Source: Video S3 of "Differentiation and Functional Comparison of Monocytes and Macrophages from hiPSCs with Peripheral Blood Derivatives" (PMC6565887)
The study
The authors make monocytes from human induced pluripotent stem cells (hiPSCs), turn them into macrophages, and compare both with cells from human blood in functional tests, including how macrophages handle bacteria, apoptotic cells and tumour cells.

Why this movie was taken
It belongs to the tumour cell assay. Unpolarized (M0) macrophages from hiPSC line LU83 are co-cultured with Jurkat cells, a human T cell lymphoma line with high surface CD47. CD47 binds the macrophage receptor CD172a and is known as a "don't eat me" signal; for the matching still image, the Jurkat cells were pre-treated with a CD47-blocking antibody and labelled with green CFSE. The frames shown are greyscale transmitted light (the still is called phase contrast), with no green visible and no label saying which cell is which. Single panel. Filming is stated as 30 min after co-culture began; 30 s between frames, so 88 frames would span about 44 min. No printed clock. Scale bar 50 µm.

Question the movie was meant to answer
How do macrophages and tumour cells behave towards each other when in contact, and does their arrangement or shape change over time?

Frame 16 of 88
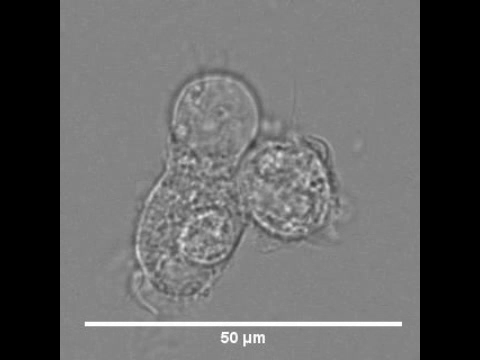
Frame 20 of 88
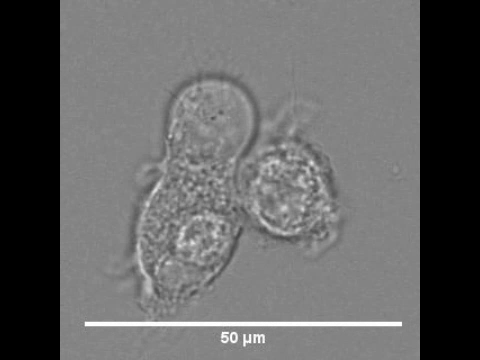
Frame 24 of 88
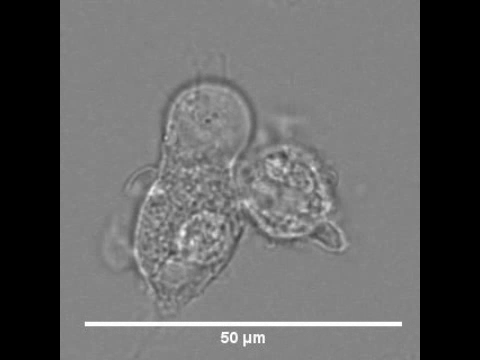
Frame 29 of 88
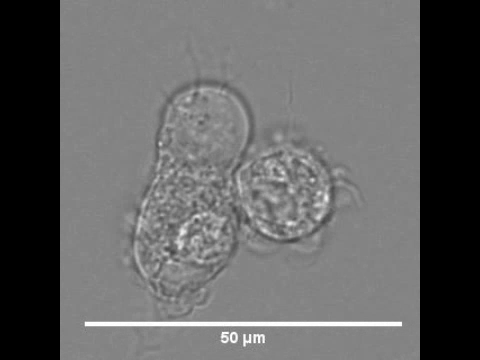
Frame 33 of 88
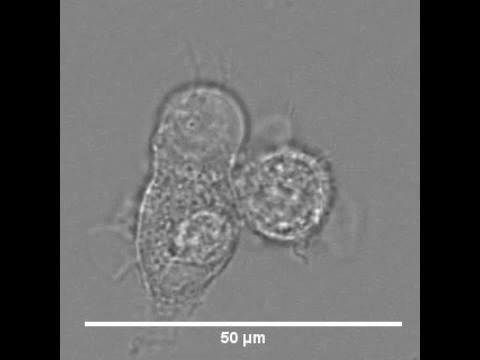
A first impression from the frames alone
Branched, anchored hairs on a supposedly non-adherent lymphoid cell raise the question of whose membrane forms the dome. Frames show several hairs at the dome's tip whose far ends stay nearly in place while the dome recedes by several micrometres. Some look Y-branched around frames 50-71. From established knowledge, branched fibres with fixed ends are typical retraction fibres of cells that had adhered and spread, which macrophages do readily, whereas Jurkat cells adhere weakly to uncoated surfaces. Inference: the dome may already carry macrophage membrane, the smooth cell may have been unusually attached, or the smooth cell may not be a Jurkat cell. The notes suggested retraction fibres but did not use them as a clue to identity.

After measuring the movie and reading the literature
Anchored hairs on a T cell being swallowed
In one filmed event, as a macrophage draws in a leukaemic T cell, thin branched threads at the T cell's outer end stay nearly fixed to the dish and lengthen; the neighbouring macrophage has a similar thread, so these look like ordinary retraction fibres, and the movie cannot show whose membrane they are.

This report rests on one engulfment event in one movie. Contact with the dish and membrane identity could not be tested, so cause and ownership are inferred.

Fine hairs project from the free end of the smooth dome, as the first reader said. The dome recedes 7.05 µm, yet the outer limit of the hairs stays near one height in 10 of 11 time bins, and their visible length grows from about 3 to 10 µm. Hair columns exceed empty columns in 8 of 8 bins at that height and match them further out. One side branch keeps its height for most of the movie while the dome moves away. The dome-rim control shows that the method would have seen movement. Sideways, the hairs move slightly faster than the background texture (0.16-0.17 against 0.08-0.12 px per frame), within tracking scatter, so "nearly fixed to the dish" is the fair wording. Pinned, branched, lengthening threads are known as retraction fibres in other cells.

Their start cannot be dated. Focus changes between frames 15 and 16. One measure finds nothing near the rim before that, another finds weak signal at hair height, and whether it is the same hairs is uncertain.

The first reader offered three readings. That the smooth cell is not a Jurkat cell is ruled out by Fig. 6C, stated to be the same field: the dome is filled with the Jurkat label, and the right-hand cell is unlabelled. That unlabelled macrophage carries a similar stationary hair, so a macrophage can make one here; Jurkat cells alone were not filmed, so whether they can is unknown.

The other two readings stay open at even odds. Late in the movie the outer contour runs smoothly from macrophage to dome around a separate sphere, with hairs rooted on that contour, which favours macrophage membrane or a cup still open at the tip. Against it, signal at hair height exists while the dome still looks mostly exposed, and no sheet is resolved over its tip.

The paper does not mention the hairs in the passages read; Fig. S5 holds only cytometry, and its other two movies cannot test them. The result is a real observation of a familiar kind. Two membrane colours and a Jurkat-alone film would settle ownership.

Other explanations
(1) Smooth cell is not a Jurkat: about 2%; Fig. 6C, stated to be the same field, shows the dome CFSE-green and a second green body in the macrophage. (2) Free filopodia: about 6%; against, the pattern and branch hold position for tens of minutes; for, hair contact with the dish was never imaged. (3) Compression or fixed-pattern artefact: about 2%; for, the background has its own drifting texture; against, hair columns exceed empty columns in 8 of 8 bins and single-hair contrast is 1.9-4.2 against a median of 0.4 in 70 empty tracks. (4) True onset at frame 16: not supported, coincides with refocus, and earlier signal exists; not strictly excluded. (5) Stage drift making the dome recede: rejected; background moves -1.8 to -3.3 px vertically over frames 5-84, opposite to the dome's +45 px over the movie.

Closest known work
Nearest: PMC11900186 (passages opened): retraction fibres anchored to the substrate at their tips, most extensively branched; same geometry, in migrating L929 cells. PMC10165398 (passages opened): rounding HeLa cells leave retraction fibres whose tips stay in place in mitosis but slip after Accutase. PMC5617392 (passages opened): time-lapse of macrophages engulfing live lymphoblasts with anti-CD47; passages read mention no such fibres. PMC8191298 (passages opened): cup versus sinking phagocytosis, background. PMC11031382 (abstract only): macrophage protrusions place membrane on CD4 T cells and confer adhesion; a lead only. Ten searches were used; none returned this case by title and opening. Left as new: only the setting, such fibres at the free end of a T cell during engulfment, n=1.

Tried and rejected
Dating onset at frame 16: confounded by refocus. Height of pattern correlation as evidence: empty background scores similarly, so only displacement and extent with empty-column controls are used. Proof that frames 1-15 show the same hairs: 0.74 against up to 0.64 in empty field, too close to rely on. Outline concavity as a measure of closure: noisy from ruffles. Left hair at row 70: track lost after about frame 65, slope not used. Aligning Fig. 6C with the movie: by eye only, not used. The first drift script errored, redone in a check.

